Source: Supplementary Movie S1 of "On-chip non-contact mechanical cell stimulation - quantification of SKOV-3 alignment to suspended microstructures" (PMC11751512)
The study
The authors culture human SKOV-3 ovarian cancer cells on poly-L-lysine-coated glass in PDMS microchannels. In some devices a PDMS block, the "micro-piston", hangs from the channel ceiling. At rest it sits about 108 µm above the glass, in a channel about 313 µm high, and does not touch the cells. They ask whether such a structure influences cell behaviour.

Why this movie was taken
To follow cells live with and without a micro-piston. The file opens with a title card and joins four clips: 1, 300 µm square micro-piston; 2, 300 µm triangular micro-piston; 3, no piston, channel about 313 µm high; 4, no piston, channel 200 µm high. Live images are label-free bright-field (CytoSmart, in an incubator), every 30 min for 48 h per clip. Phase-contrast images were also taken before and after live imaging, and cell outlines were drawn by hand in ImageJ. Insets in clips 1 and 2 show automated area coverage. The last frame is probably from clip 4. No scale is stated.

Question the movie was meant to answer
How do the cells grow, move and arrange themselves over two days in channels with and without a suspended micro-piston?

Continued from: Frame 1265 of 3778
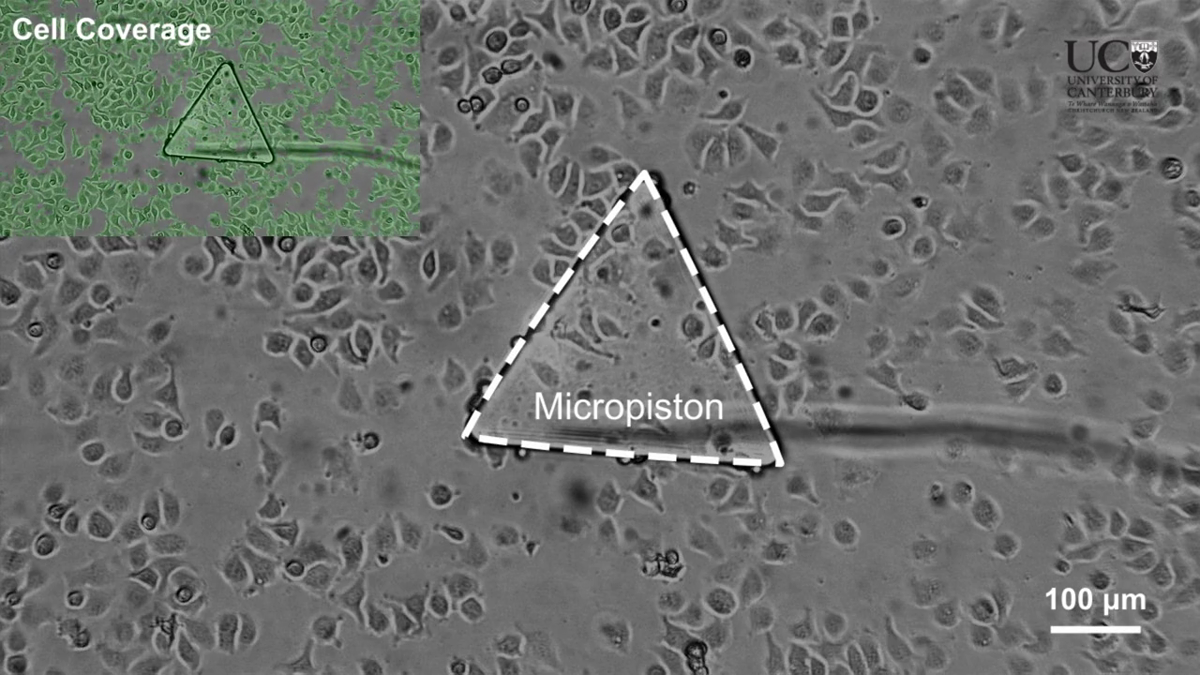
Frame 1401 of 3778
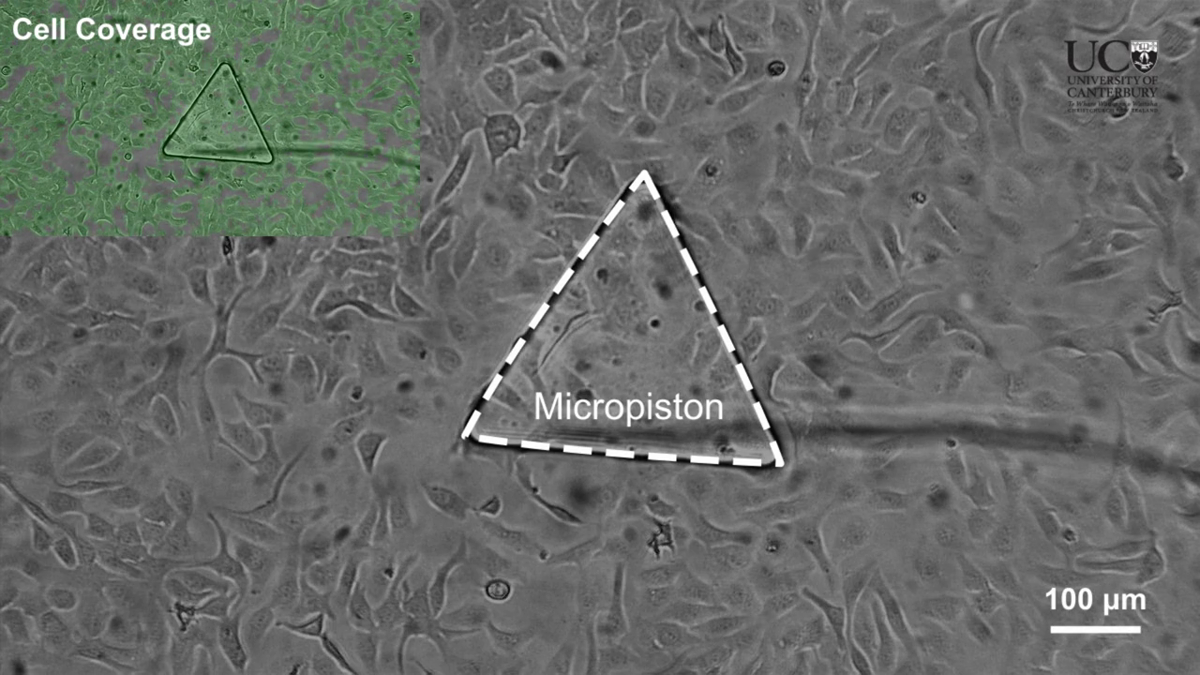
The SKOV-3 cells go from compact and tapered to broadly spread, with two phases. First they elongate quickly into spindles and stars as they push into open glass: the coverage mask rises steeply within about an hour and a half and peaks at roughly four hours, far too fast for growth. They then flatten and lose contrast, as thinning cells do when lamellipodia and adhesions extend, and the mask falls back by about eight hours although few cells leave, so poor detection of very flat cells probably explains much of that fall, as it may have in the square-piston culture. Most rounded cells disappear, suggesting that many were late attachers, although some may have detached.

Division has begun too. Above the upper left border a cell rounds up, shows a band across its middle, then becomes two compact bodies that flatten, all within about two hours, as in mitosis.

Along the upper left border, several cells stretch across the edge early on, as infill predicts. Yet beneath the block one cell draws out into a spindle about 100 µm long that lies roughly along that same edge and keeps this direction, so the border imposes no single orientation. Small groups far from the piston also line up, which favours neighbour contact and space. Coverage under the lower half remains hard to judge through the piston's texture.

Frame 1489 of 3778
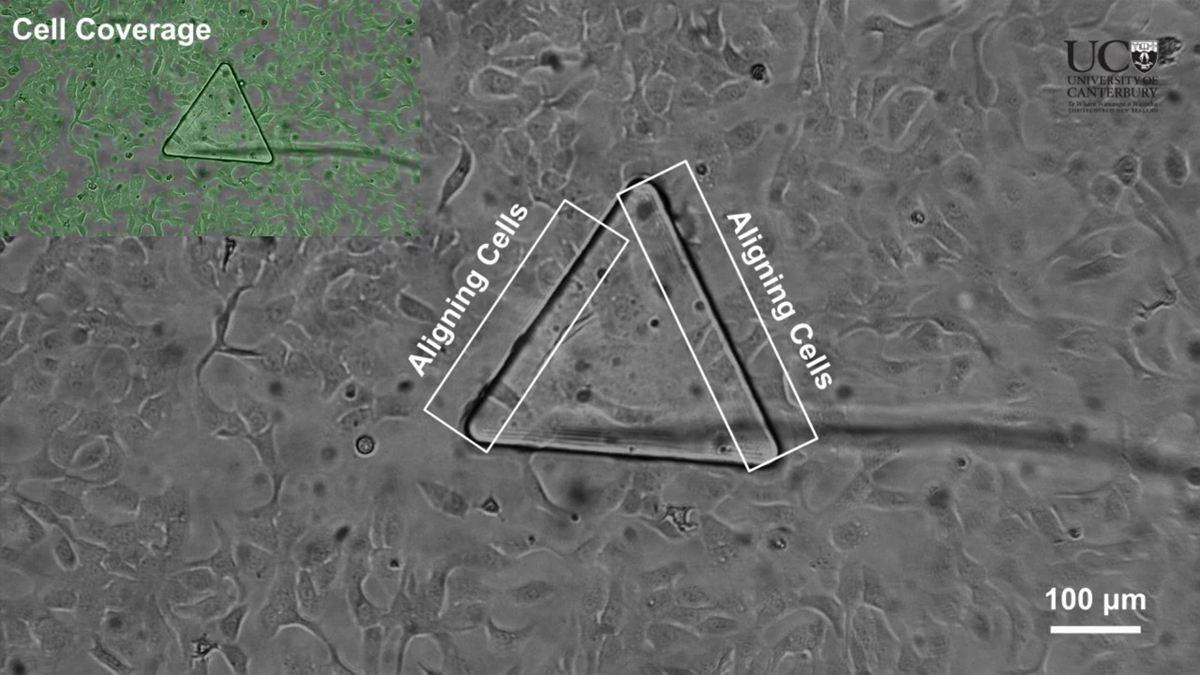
The SKOV-3 cells have left fast spreading for a slower phase of thinning and local rearrangement. Most now look broad and faint, with nuclei visible in thin cytoplasm, and many earlier spindles have become polygonal as neighbours close in. The coverage mask stays roughly level, and faint cells fill some of the areas it leaves out, so real free space is probably smaller than it suggests. Some cells still divide: one at the apex of the piston rounds up and is soon two small bodies, and another nearby contracts and respreads.

At the piston, a cell near the lower left corner keeps its axis across the border, and narrow cells just inside the right border become clearer later, also pointing across it. Infill still explains both. The spindle beneath the block keeps running along the left edge but shortens and fades, so even within the "aligning cells" zones order is mixed and changeable.

One rounded cell left of the piston persists almost in place for about seven hours, which favours a poorly attached or dying cell over ordinary mitosis.

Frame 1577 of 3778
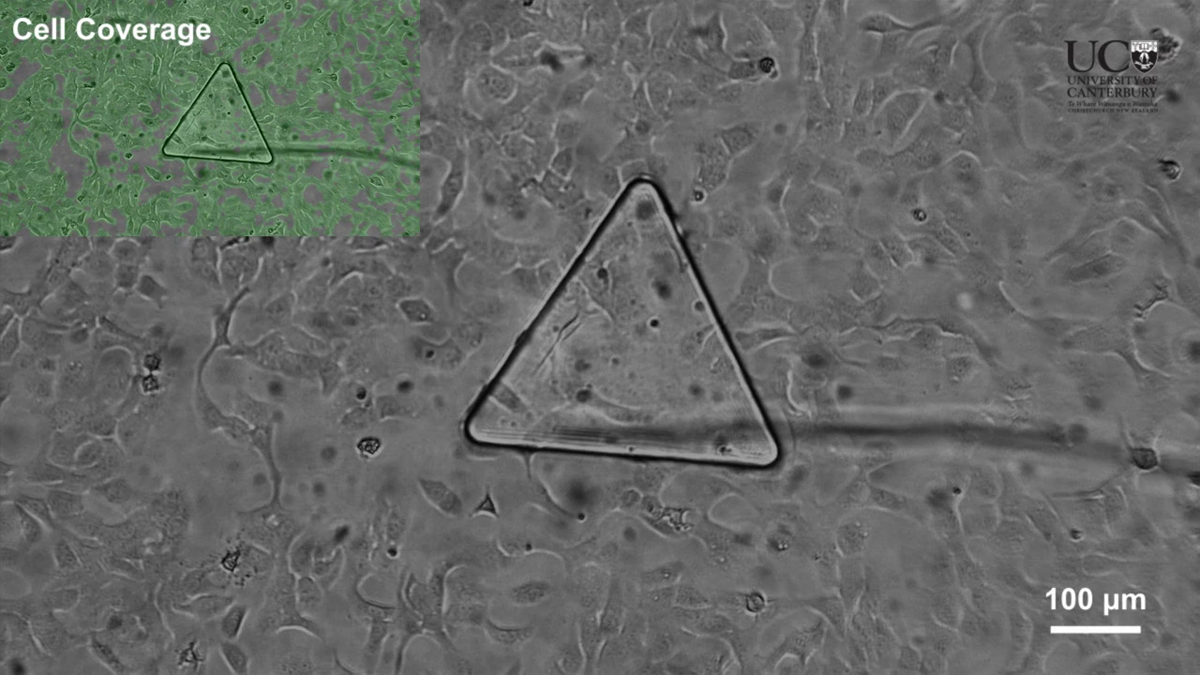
The SKOV-3 cells continue slow local rearrangement at a steady pace: the layer keeps its place, and neighbours change no faster at the end of the interval than before, although the 24 h point has passed. There is no sign of the disturbance that the square-piston culture showed at its medium exchange.

Beneath the piston, the spindle along the left edge remains, and late on a branched cell darkens and contracts beside that border, while the lower-left cell keeps its axis across it. Cells there can thus adopt different directions within tens of micrometres.

Above the upper left border, a cell contracts, gives two compact bodies and is flat again within about two hours, so it probably divided. Just outside the right border, a dark, compact body appears at the end of a cell, then is gone while elongated cells still reach across the edge. It is smaller than the mitotic spheres elsewhere, so division, a shed fragment or a passing dying cell are all possible.

The long-lived rounded cell left of the piston has become dark and lobed, strengthening the case that it is dying. A pair of compact bodies nearby could be daughters or distressed cells.

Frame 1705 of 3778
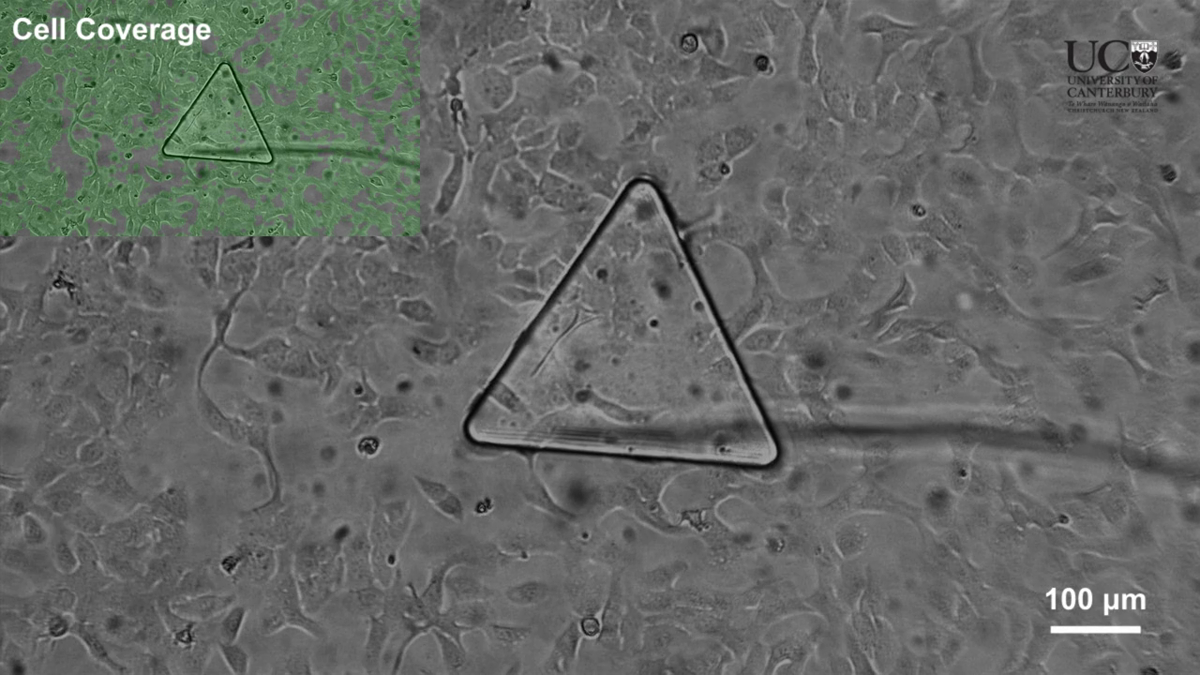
The SKOV-3 cells now divide repeatedly around the triangle while most neighbours barely move. Just outside the right border, one cell balls up with a long, thin process still attached, as mitotic cells often keep retraction fibres anchored to the glass, and it is soon two touching bodies that flatten in place. A sphere farther right, another beside the apex and one near the lower right corner each become two bodies as well, and the first two pairs flatten within about half an hour to an hour. Left of the upper left border, two cells round close together and respread. Splitting into respreading pairs shows that these cells are dividing rather than dying, so growth adds to the layer here.

Beneath the block, the branched cell beside the left border becomes a refractile sphere for about an hour, then only faint, flat cells remain, which fits mitosis, though I see no daughters. The spindle there grows a forked end and keeps running roughly along the left edge, while a lens-shaped cell at the right border still points toward it. Orientation stays mixed, and a smooth-edged open area beside that border becomes more distinct rather than filling.

The long-lived rounded cell left of the piston persists, and a small three-pointed cell below it contracted into a compact body, probably in distress.

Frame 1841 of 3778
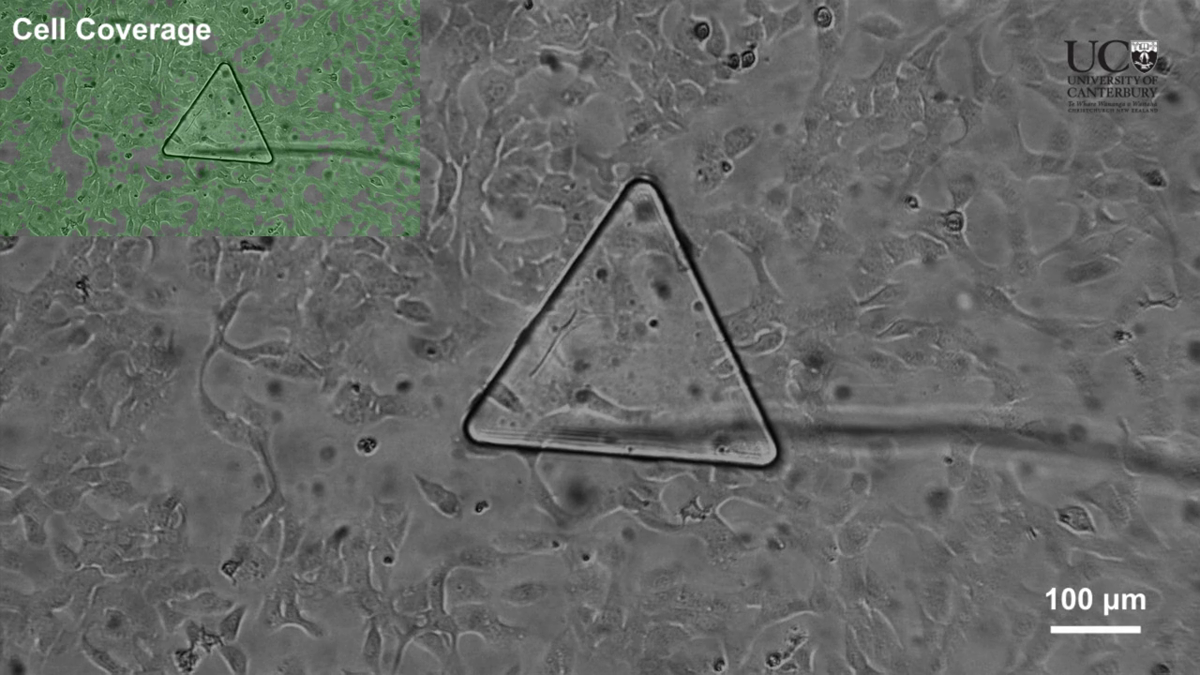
The SKOV-3 cells keep cycling in place, now clearly including beneath the triangular block. In the block's upper half, a cell contracts into a refractile teardrop with a tapered tail, rounds into a sphere with a band across its middle, then becomes two touching bodies that flatten: a division completed in about two hours under the piston, the tail probably still anchored to the glass. At about the same time, cells at the right border and below the lower edge also round and soon give way to flat cells, so several cells entered mitosis almost together, although their daughters are harder to trace and detachment remains possible for some.

On the upper right border, a branched cell balls up into a bright body, then dark, narrow bodies lie along the edge. They could be its daughters. Farther down that border, cells instead extend across it, and the spindle beneath the block still follows the left edge, so even the authors' "aligning cells" zones hold mixed directions.

The layer around them hardly moves, the smooth-edged opening outside the right border persists, and coverage shows no clear rise: these divisions are not yet closing the gaps.

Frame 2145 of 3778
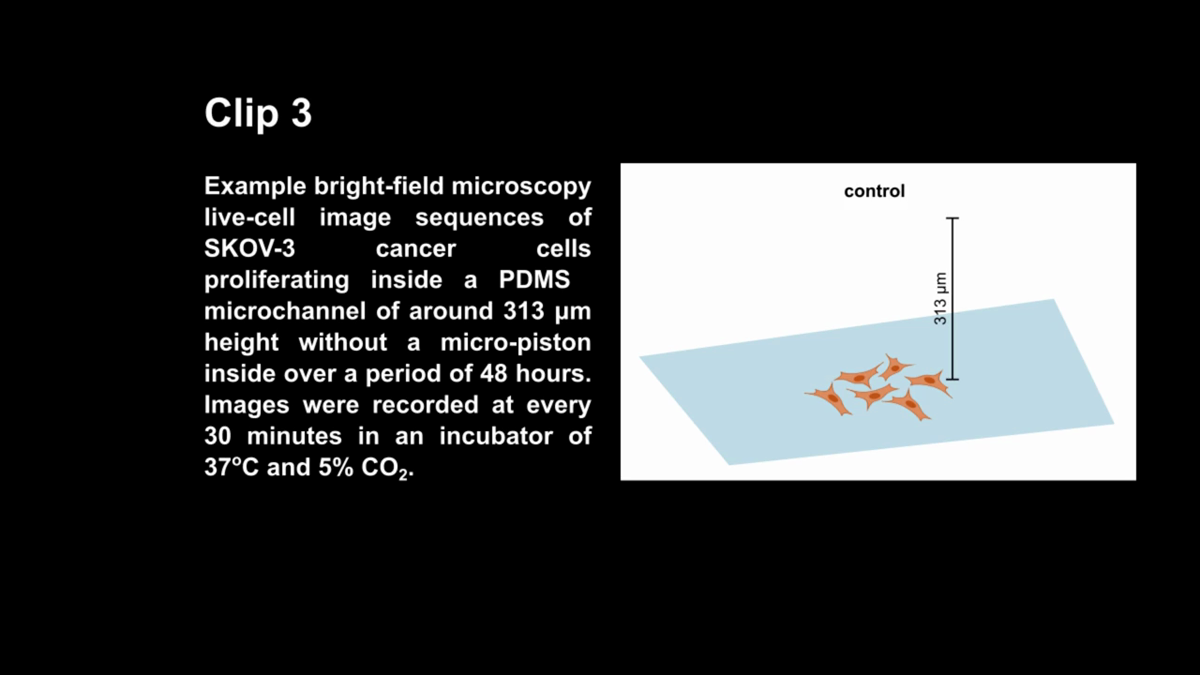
The SKOV-3 cells along the triangle's edges changed mainly in shape over 49 h: compact, near-round cells became angular or elongated, while the outlined number barely rose, from about 15 to 17. The square's border count roughly doubled, so net infill at the edges was weaker here. A row of cells already lay on the upper left edge at 0 h, so many there could simply have spread where they settled. More now occupy the right border, consistent with some infill or division.

About a dozen cells already sit beneath the block at 0 h, most of them in its upper half, while the lower half is nearly empty. The footprint thus starts patchy rather than bare, and open areas to its left and below look similarly sparse, so uneven seeding remains a sufficient explanation without any response to the block. Many outlined cells now lie across or oblique to the edge, but others are compact, and the interior spindle running along the left edge is not outlined, so selection favours crossing cells.

The next culture, in a 313 µm channel, has no piston. No cells are visible yet. It can show how much spreading, local alignment and gap persistence occur without a piston; a fair orientation comparison would need matched outlines along imaginary edges.

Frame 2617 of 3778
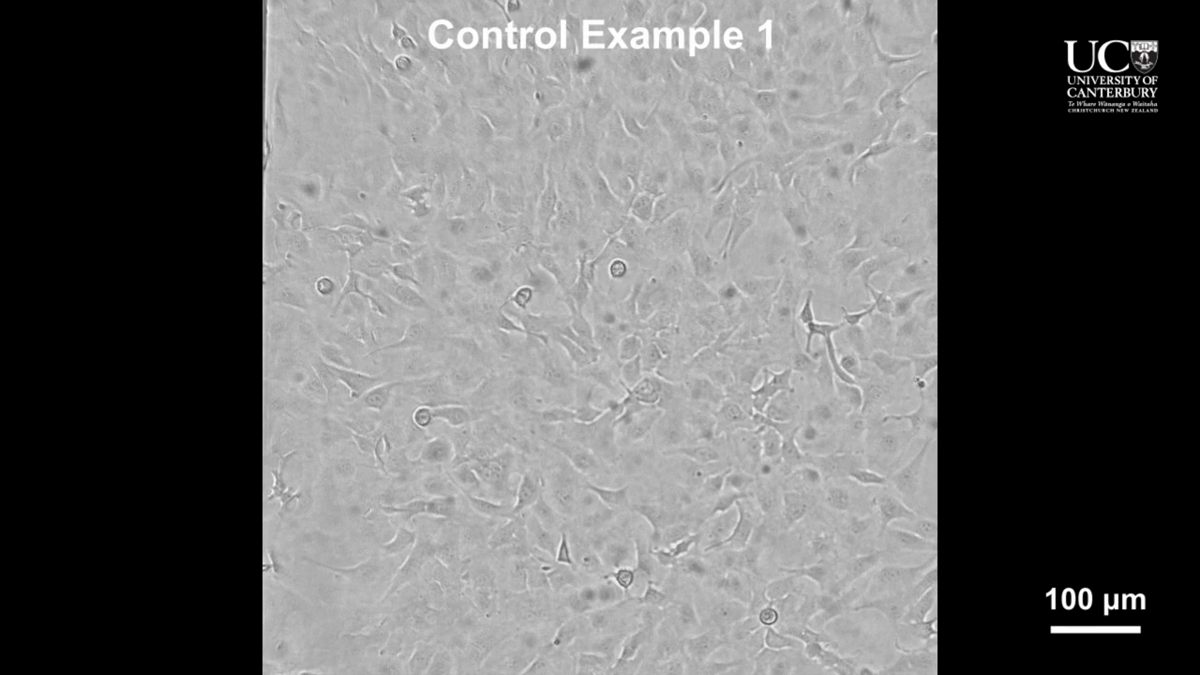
Without any piston, the SKOV-3 cells start as near-spheres that have barely attached and follow the same course. Within about an hour and a half most have become tapered or star-shaped, and within about three hours spindles cover most of the open glass, so the block is needed neither for spreading nor for filling. They then flatten into a thin, closely fitted layer over the first day: contrast falls and nuclei show through spread cytoplasm while neighbours keep reshaping.

Small groups of parallel spindles form and dissolve here, and crescent-shaped cells line smooth-edged openings, one holding its curve for some time. Local order and rounded pockets thus arise from neighbour contact and tension alone, which weakens any reading of similar features in the earlier clips as piston effects. It does not test orientation across a border.

At about 24 h the whole field shifts briefly and outlines sharpen, which suggests that the device was handled, perhaps for a medium exchange. A cell that was rounding just then splits into two bodies that flatten within an hour, so division goes on. Over the next hours, about seven rounded cells appear where there had been few; another becomes a pair and respreads, which supports mitosis for some. A few cells instead contract into dark, branched shapes, so stress could also contribute.

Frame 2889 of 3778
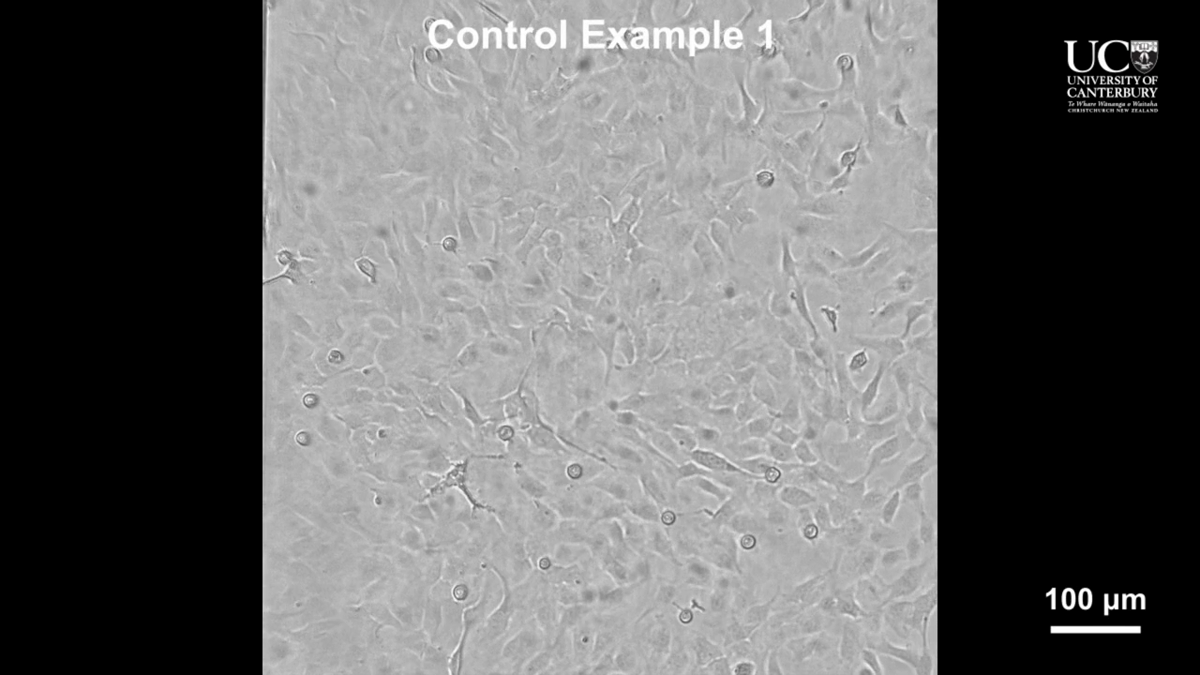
The SKOV-3 layer is now nearly filled but has a mixed population: most cells reshape slowly against their neighbours, while more of them sit as spheres. Much of the early burst of rounding is mitosis: several spheres, some with a band across the middle, become two touching bodies and flatten into neighbouring cells, the whole sequence lasting about one to two hours. The accompanying dark, branched contractions mostly subside.

Several later spheres do not follow that path. At least two stay round and almost in place for some 13–15 h to the end of the clip, much longer than the divisions beside them, so arrest, poor attachment or death fits better for these. A thin cell on the right shrinks into a small star, and another has just contracted into a beaded, branched form, probably from stress.

Near the centre, a broad cell is replaced by a very long, narrowing spindle, possibly several cells end to end, and neighbours come to lie parallel beside it. Local alignment can therefore arise and last without a piston, probably through contact guidance and crowding.

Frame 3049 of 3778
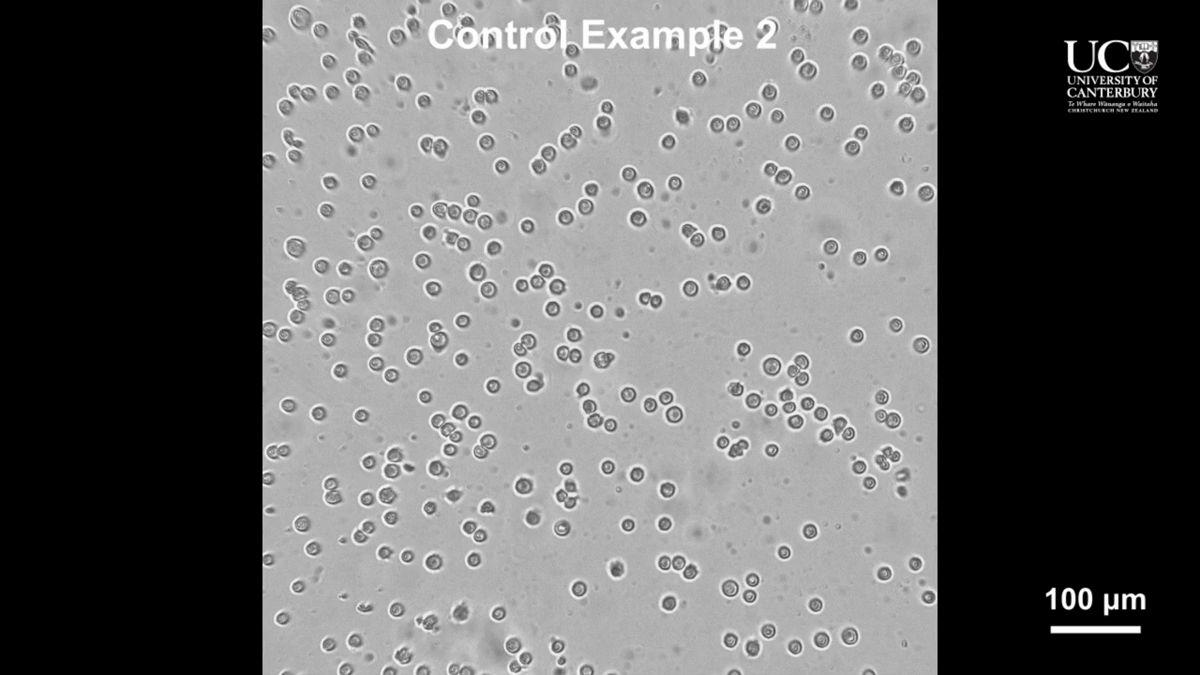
The SKOV-3 cells of this new culture, in a 200 µm channel without a piston, have only just settled and show almost no spreading. Nearly all are refractile spheres about 15–20 µm across, their shape still set by cortical tension; poly-L-lysine can hold them by charge before integrin adhesions and actin protrusions flatten them. A few angular cells may be starting to spread or may be damaged. Touching pairs, short chains and clusters probably reflect settling or incomplete dissociation.

This culture starts at much the same stage as the taller control, which also opened as near-spheres, so the two piston-free clips can be compared roughly hour by hour; only the triangular-piston culture was clearly further spread at its first view. Density is uneven, with open patches of roughly 100 µm or more, so seeding alone makes gaps, though none as large and well-bounded as the piston footprint.

Because spheres have no long axis, any later alignment must arise here through spreading and contact. The fate of the previous culture's persistent spheres remains unresolved.

